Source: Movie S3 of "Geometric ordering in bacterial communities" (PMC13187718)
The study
The authors place bacteria at chosen points on agar or liquid surfaces, film the populations as they grow, and compare the images with a simple computer simulation, the Radial Growth Model (RGM), which leaves out details such as chemotaxis and nutrients. They ask whether simple geometric rules can describe how populations share space.

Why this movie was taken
It is the test with two different species, Plesiomonas sp. (strain ZOR0011) and Aeromonas sp. (strain ZOR0001), both of which also colonize the zebrafish gut. Left panel: greyscale flatbed-scanner images of one petri dish of tryptic soy medium with 0.2% agar (swim-assay conditions), kept at 30 °C; Plesiomonas was inoculated on the left and Aeromonas on the right. There is no fluorescent label. Right panel: RGM simulation from the same starting arrangement, with an expansion rate set separately for each population; blue is the left population, orange the right, and the black ring the dish boundary. Scans were taken every 20 min; the movie covers about 14 h. No clock is printed. Scale bar 1 cm.

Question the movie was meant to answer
How do populations of two different species occupy a shared surface over time, and how does the simulation compare with the real dish?

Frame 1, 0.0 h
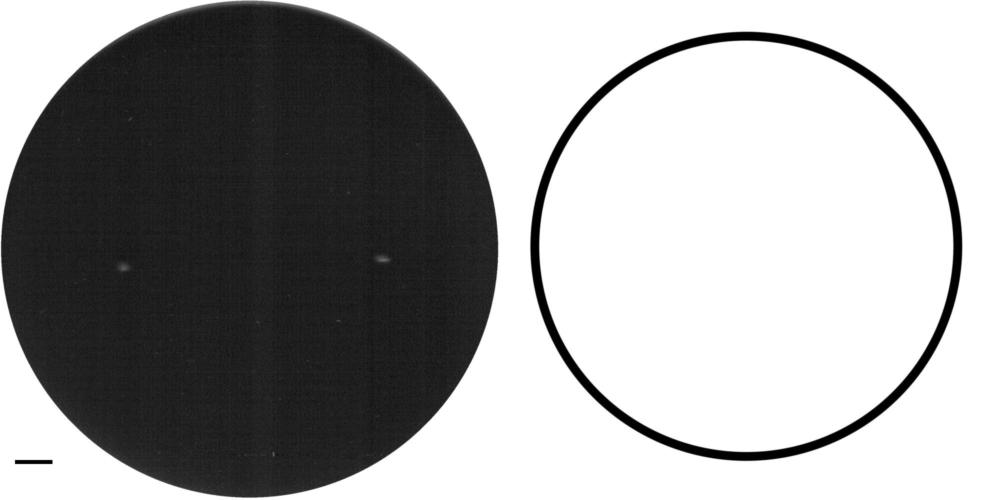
Two motile gut bacteria, Plesiomonas and Aeromonas, are about to share one dish of nutrient-rich soft agar. At 0.2%, agar forms a loose, water-filled mesh, and in other swim assays flagellated cells run and tumble through such pores. Their populations expand because cells divide while descendants swim outward, often following nutrient gradients that their own feeding creates, so a front can travel far faster than a colony growing on hard agar. The experiment asks whether start position and each species' expansion rate are enough to predict who holds which territory, or whether chemotaxis, nutrient depletion or antagonism must be added. The RGM keeps only the geometry.

At present both populations are confined to their inoculation sites: two small, faint spots about 7 cm apart, each roughly 3 cm from the nearest wall. Unlabelled cells show up here by scattering light, so brightness roughly reports cell density, though some of this initial signal may come from the inoculation mark in the gel. Neither spot has a halo, so no detectable front has left either site, although sparse swimmers would be invisible to the scanner. The rest of the dish is unclaimed, and the simulated arena likewise shows no visible territory yet.

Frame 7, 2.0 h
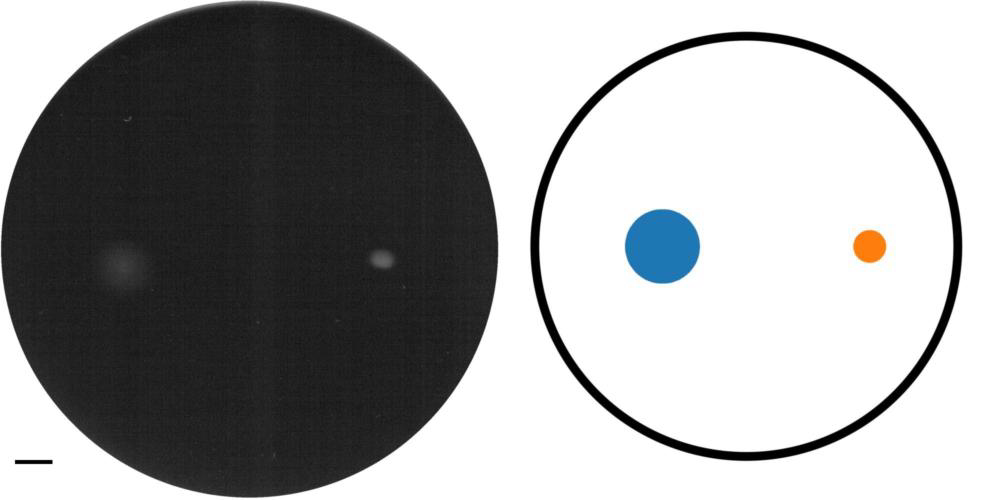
Both populations have passed through a short lag and begun to expand, and the two species are already using the space differently. For about 0.7 h neither changed detectably, probably because cells were adjusting to fresh medium and were still too few to scatter much light. By 1.0 h each inoculum scattered roughly 40% more light without spreading visibly, so division probably became detectable before the spread did. From about 1.4 h Plesiomonas spread quickly into a diffuse halo, now about 1.4 cm across, while its bright core faded. That fits cells swimming out through the agar faster than division refills the centre. Aeromonas instead thickened and stayed compact, about 0.6-0.7 cm across, its total signal having more than tripled since the start, so its cells are accumulating near the inoculation site. Slower swimming, a longer motility lag or weaker chemotaxis could each explain this.

The halo edge marks detectable density, so swimmers may already lie beyond it. The RGM captures the faster spread of Plesiomonas, but its disks grow from the start and are now larger relative to the dish than either real population, consistent with its having no lag.

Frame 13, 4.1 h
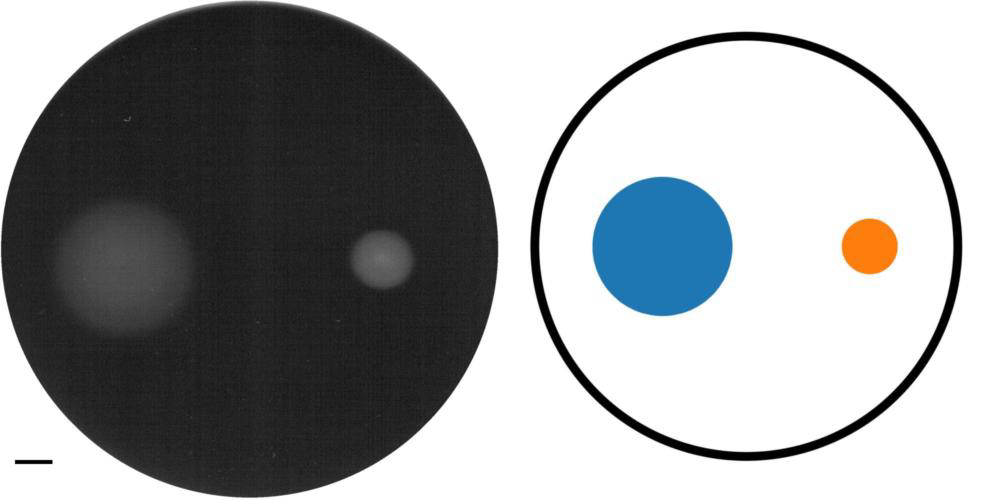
Both species have now become outward-moving swimming fronts. Plesiomonas went from about 1.4 to 3.8 cm across and Aeromonas from about 0.6 to 1.7 cm. Aeromonas, compact at 2 h, therefore had a delayed or slow start rather than an inability to spread. Both edges and both densities jump together between 3.1 and 3.4 h, by about twice a usual step, which points to a skipped scan rather than a burst of swimming. Allowing for it, Plesiomonas sped up only modestly, from about 5 to 6 mm/h, and Aeromonas barely, at a little over 2 mm/h. The slow gain may reflect a front maturing as growing cells deplete nutrients and steepen the gradients they follow, although rising density also carries more of each edge above the scanner's detection limit.

Both territories brightened while widening, so division outpaces dilution. Plesiomonas is a broad plateau with a soft edge, whereas Aeromonas is denser, with a brighter centre, suggesting fewer of its cells leave per division.

Both remain round and about 4 cm apart, with no visible attraction or inhibition. Relative to the dish, Aeromonas now nearly matches its RGM disk; Plesiomonas still trails slightly, but is closing the gap left by its lag.

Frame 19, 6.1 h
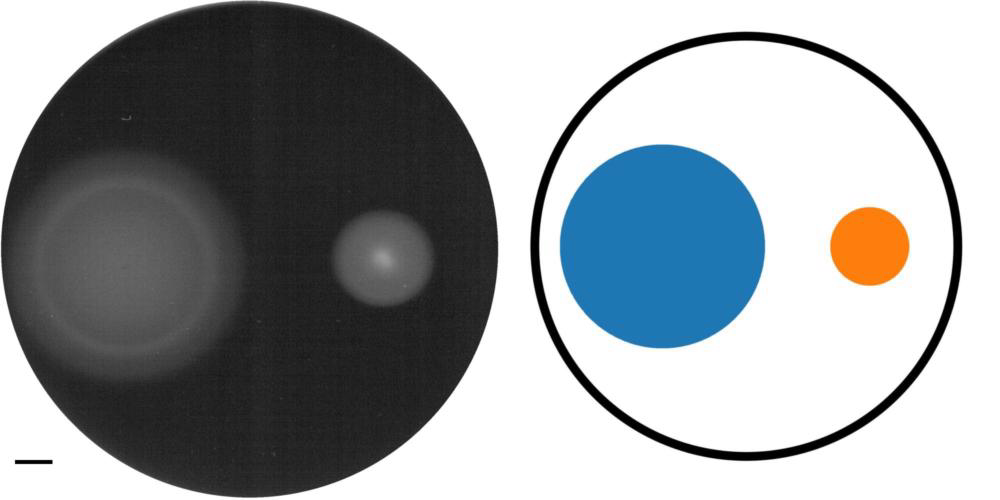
Both populations are now expanding at steady speeds, and the Plesiomonas population has organized internally. Its leading edge advanced about 6.5 mm/h, against about 2.6 mm/h for Aeromonas, widening the territories to roughly 6.5 and 2.8 cm. Neither front shows a further clear acceleration, as expected once growth and outward swimming are balanced at a maturing front.

From about 4.8 h, Plesiomonas formed a second, denser ring inside its diffuse front. The ring moved outward, now about 4.5 cm across, and at nearly 8 mm/h it is gaining on the edge. In Salmonella on tryptone soft agar, the outer ring is assigned to serine and the inner one to aspartate (PMC3718329). A similar sequence, with the later band using what the first left behind, could apply here, but a growth or oxygen-dependent switch is also possible.

Aeromonas instead built up a bright core, probably descendants left behind and still dividing.

The fronts remain over 2 cm apart without visible distortion. Plesiomonas has essentially reached the near wall, while its RGM disk, now similar in relative size but placed closer to centre, has not. The RGM has no counterpart to the internal ring.

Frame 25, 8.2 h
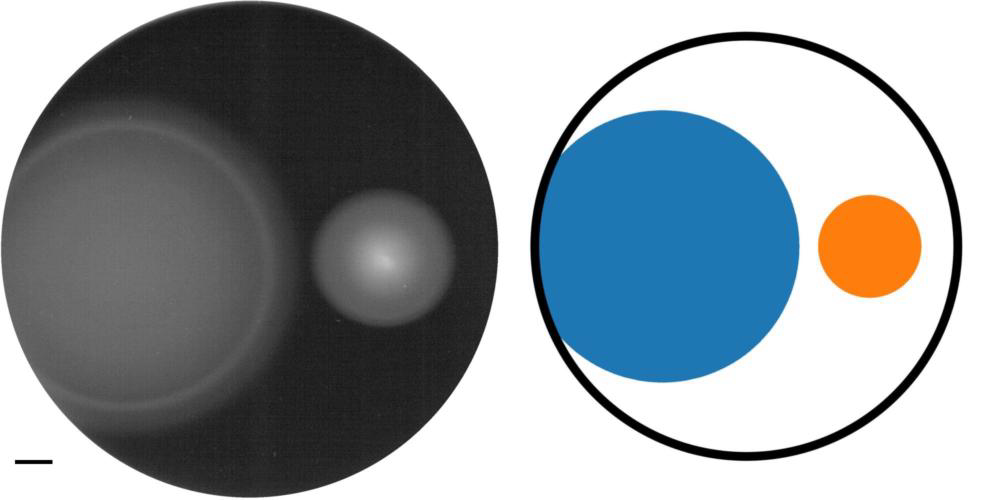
The Plesiomonas population is now confined by the wall on one side, but its free front keeps advancing at about 7 mm/h and is closing on Aeromonas. Its internal ring moved slightly faster, nearly 8 mm/h, reaching the wall around 7.2-7.5 h and trailing the detectable free edge by roughly 9 mm. This persistent two-band structure fits a second travelling wave of swimmers following whatever the leading cells leave behind. Neither band visibly piles up or rebounds at the wall, and the free arc stays round, so each stretch of front probably responds to local conditions.

Aeromonas widened from about 2.8 to 3.9 cm at a steady rate of about 2.7 mm/h, with its centre still densest. Its facing side is not flattened, although only about 4 mm separates the clearly visible edges and a faint signal now bridges even that gap, so the sparsest swimmers are probably just meeting. Any inhibitor or shared nutrient depletion has yet to slow either front detectably.

The RGM also predicts wall truncation and a narrow gap, though its Aeromonas disk is now relatively smaller than the real population.

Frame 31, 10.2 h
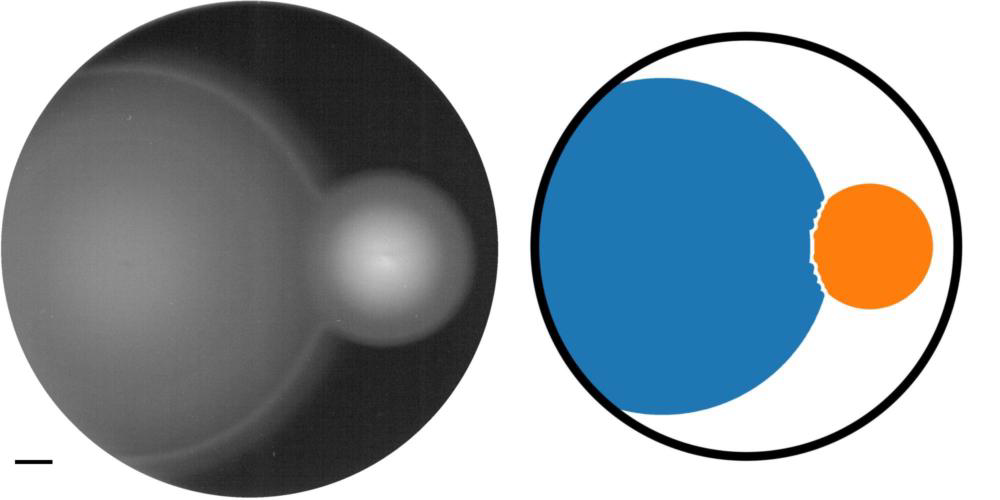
The two populations have met, and Plesiomonas loses its ring only where Aeromonas is present. Their diffuse edges overlapped by about 8.5 h, and the last dark cleft between them filled by 9.2 h. Their free arcs kept their earlier speeds: the Plesiomonas ring still advances nearly 8 mm/h, and Aeromonas widened from about 3.9 to 4.9 cm. No clear zone persists between them, which argues against a strong, long-range diffusible inhibitor.

The Plesiomonas ring reached the edge of Aeromonas around 9.2 h and was gone there by 9.6 h, while its flanks reach the two junctions intact. Probably the cells there find nutrients, and the gradients that guide them, already consumed; contact-dependent antagonism could also stop them. Without species labels, some intermixing remains possible.

Plesiomonas also became denser around its old inoculation site, so cells behind the front are probably still dividing, though re-accumulation by swimming is possible.

The RGM disks touch at about 9.2 h, somewhat after the real diffuse edges but as the cleft fills, with an interface bowed toward Plesiomonas. Its stationary, sharp border is cleaner than the diffuse real one.

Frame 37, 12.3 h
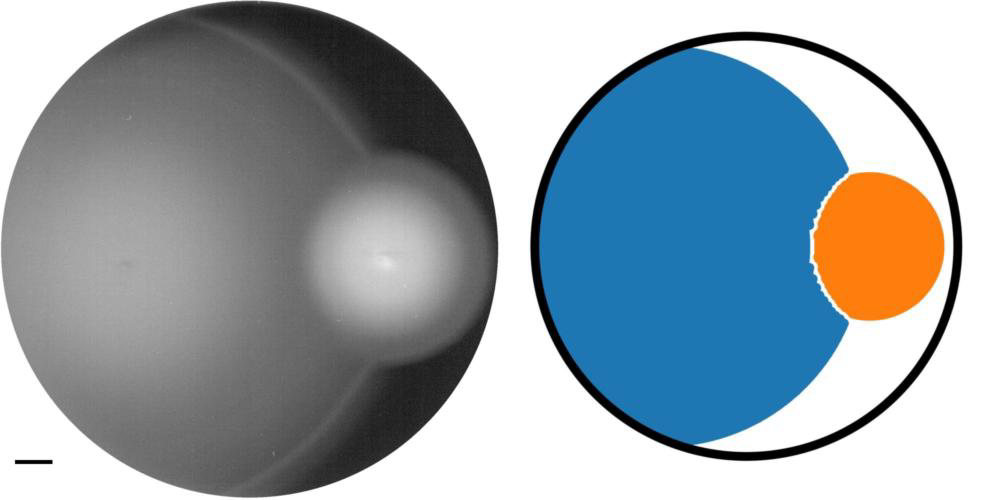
Plesiomonas and Aeromonas are now filling space mainly where it is still free, while their contact lengthens as Plesiomonas flanks sweep around its neighbour. The Plesiomonas ring still advances at nearly 8 mm/h, and Aeromonas at about 2.6 mm/h, widening from 4.9 to 6.0 cm along its free arcs and meeting its near wall around 12 h. Only two shrinking wedges, about a tenth of the dish, remain unclaimed. The ring moves as fast beside the junctions as far from them, so contact appears to act locally.

Aeromonas's dense core has broadened by about the same amount toward Plesiomonas as toward the free side, so its accumulation is not visibly held back by its neighbour. The density trough between the species has shifted only 1-2 mm toward Plesiomonas since 10.2 h, but a nearly fixed trough cannot exclude mixing. On its free side a dimmer swimming band still precedes the core.

Plesiomonas keeps brightening broadly around its origin, so its depleted interior probably still supports growth, perhaps on less preferred nutrients or at changing oxygen levels.

The RGM also fixes the first contact line and extends it outward, but lacks these density changes, and its Aeromonas remains too small.

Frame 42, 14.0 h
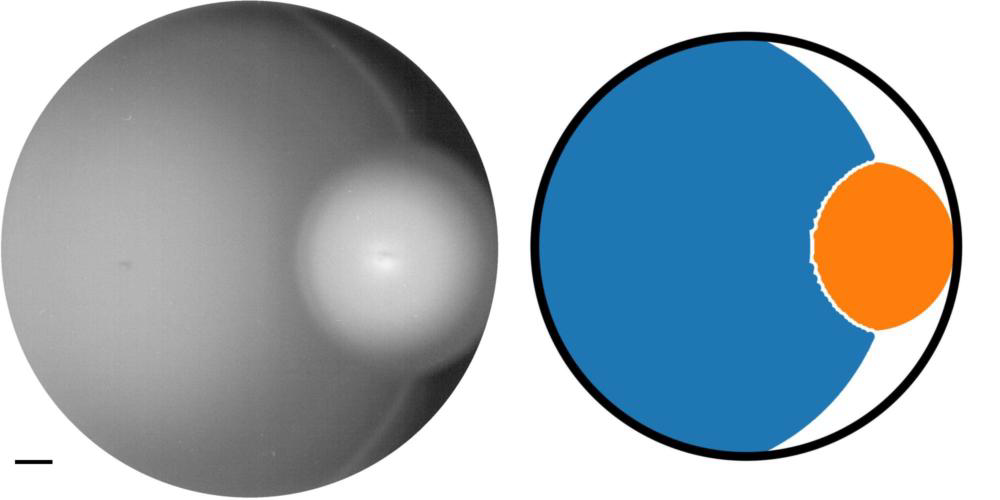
Plesiomonas and Aeromonas are finishing the division of the dish, with growth behind the fronts now as prominent as expansion. The Plesiomonas ring still advances nearly 8 mm/h along its flanks, and the free arcs of Aeromonas, now pressed against the wall between them, have widened to roughly 6.8 cm, leaving two small, separate wedges of sparsely occupied agar. Neither flank slows visibly beside Aeromonas, so any interaction still appears local.

The dense Plesiomonas interior has spread across much of its half, mainly into territory occupied hours ago, which favours continued growth there. A dimmer zone remains next to Aeromonas, though it too is brightening, perhaps because it was colonized later or because both species drained its nutrients.

The Aeromonas core has broadened another 4-5 mm on both its Plesiomonas and its free side, and the trough between the species has shifted about another millimetre toward Plesiomonas. Local growth is enough to explain this, but limited invasion and mixing are possible.

The RGM also keeps two wedges, larger than the real ones, and only now brings Aeromonas to the wall, about two hours later than in the dish. It thus captures the broad territories, but not the density within them or the soft interface.

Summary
Plesiomonas and Aeromonas claim soft agar by dividing while their descendants swim outward, probably along nutrient gradients made by their own feeding. Both thickened detectably by about 1.0 h; Plesiomonas spread from about 1.4 h, while Aeromonas first thickened in place. Plesiomonas then sped up gradually from about 5 to 7 mm/h and Aeromonas from just over 2 to about 2.7 mm/h; an abrupt jump of both near 3.1-3.4 h looks like a skipped scan. From about 4.8 h, Plesiomonas carried a second, denser ring behind its diffuse edge, moving at nearly 8 mm/h, whereas Aeromonas kept a dense core. Plesiomonas reached its near wall around 6 h; the diffuse edges of the two populations met at about 8.2-8.5 h and the cleft between them filled by 9.2 h. The Plesiomonas ring then faded where it faced Aeromonas, but its flanks continued around its neighbour without visible slowing. Both interiors kept brightening, which points to growth behind the fronts. Aeromonas met its wall around 12 h, and by 14 h only two small wedges remained sparsely occupied.

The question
The movie answers this partly. Each species expands nearly radially until it meets the wall or the other population, and the faster Plesiomonas takes most of the dish (4.1, 8.2 and 14.0 h). The RGM reproduces the wall truncation, narrow gap, approximate contact time, bowed interface and two remaining wedges (8.2, 10.2 and 14.0 h). It omits the lag, internal ring, density differences and soft border. Relative to the dish, its disks start at once but grow more slowly (about 5 and 1.8 mm/h) than the real fronts, so it leads early and lags late: its Aeromonas ends too small, reaches the wall about two hours late, and about a tenth of its arena is still empty at 14 h. Because its expansion rates were set per population, matching sizes is a weak test; the shape of the shared boundary is stronger evidence. Without species labels or single-species dishes, exclusion cannot be separated from mixing.

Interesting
1. Plesiomonas forms a second travelling ring from about 4.8 h, visible at 8.2 h. It could be swimmers following a second nutrient, as assigned for the two rings of Salmonella on tryptone soft agar (PMC3718329), or an oxygen-dependent switch. The ring is certain, its cause is not. Defined media with single amino acids, oxygen sensors and chemotaxis mutants would test this.

2. The Plesiomonas ring fades only beside Aeromonas (9.6-10.2 h), yet the Aeromonas core broadens equally toward Plesiomonas and toward free agar, and the trough between them shifts only 2-3 mm toward Plesiomonas by 14 h. In the same study's V. cholerae dish, neighbouring populations leave a narrow dark seam, which is not seen here. Local nutrient depletion seems more likely than long-range inhibition, but contact killing or mixing remains possible; my confidence is moderate. Differently labelled strains, sampling across the border, secretion mutants and agar pre-depleted by Aeromonas would separate these.

3. Plesiomonas thickens again around its origin, clearly by about 10 h, leaving a dimmer zone beside Aeromonas at 14 h. The brightening is clear, and late growth on less preferred nutrients is plausible, although re-accumulation or altered light scattering could contribute. Viable counts, a growth reporter and a single-species dish would test whether Aeromonas causes the dimmer zone.

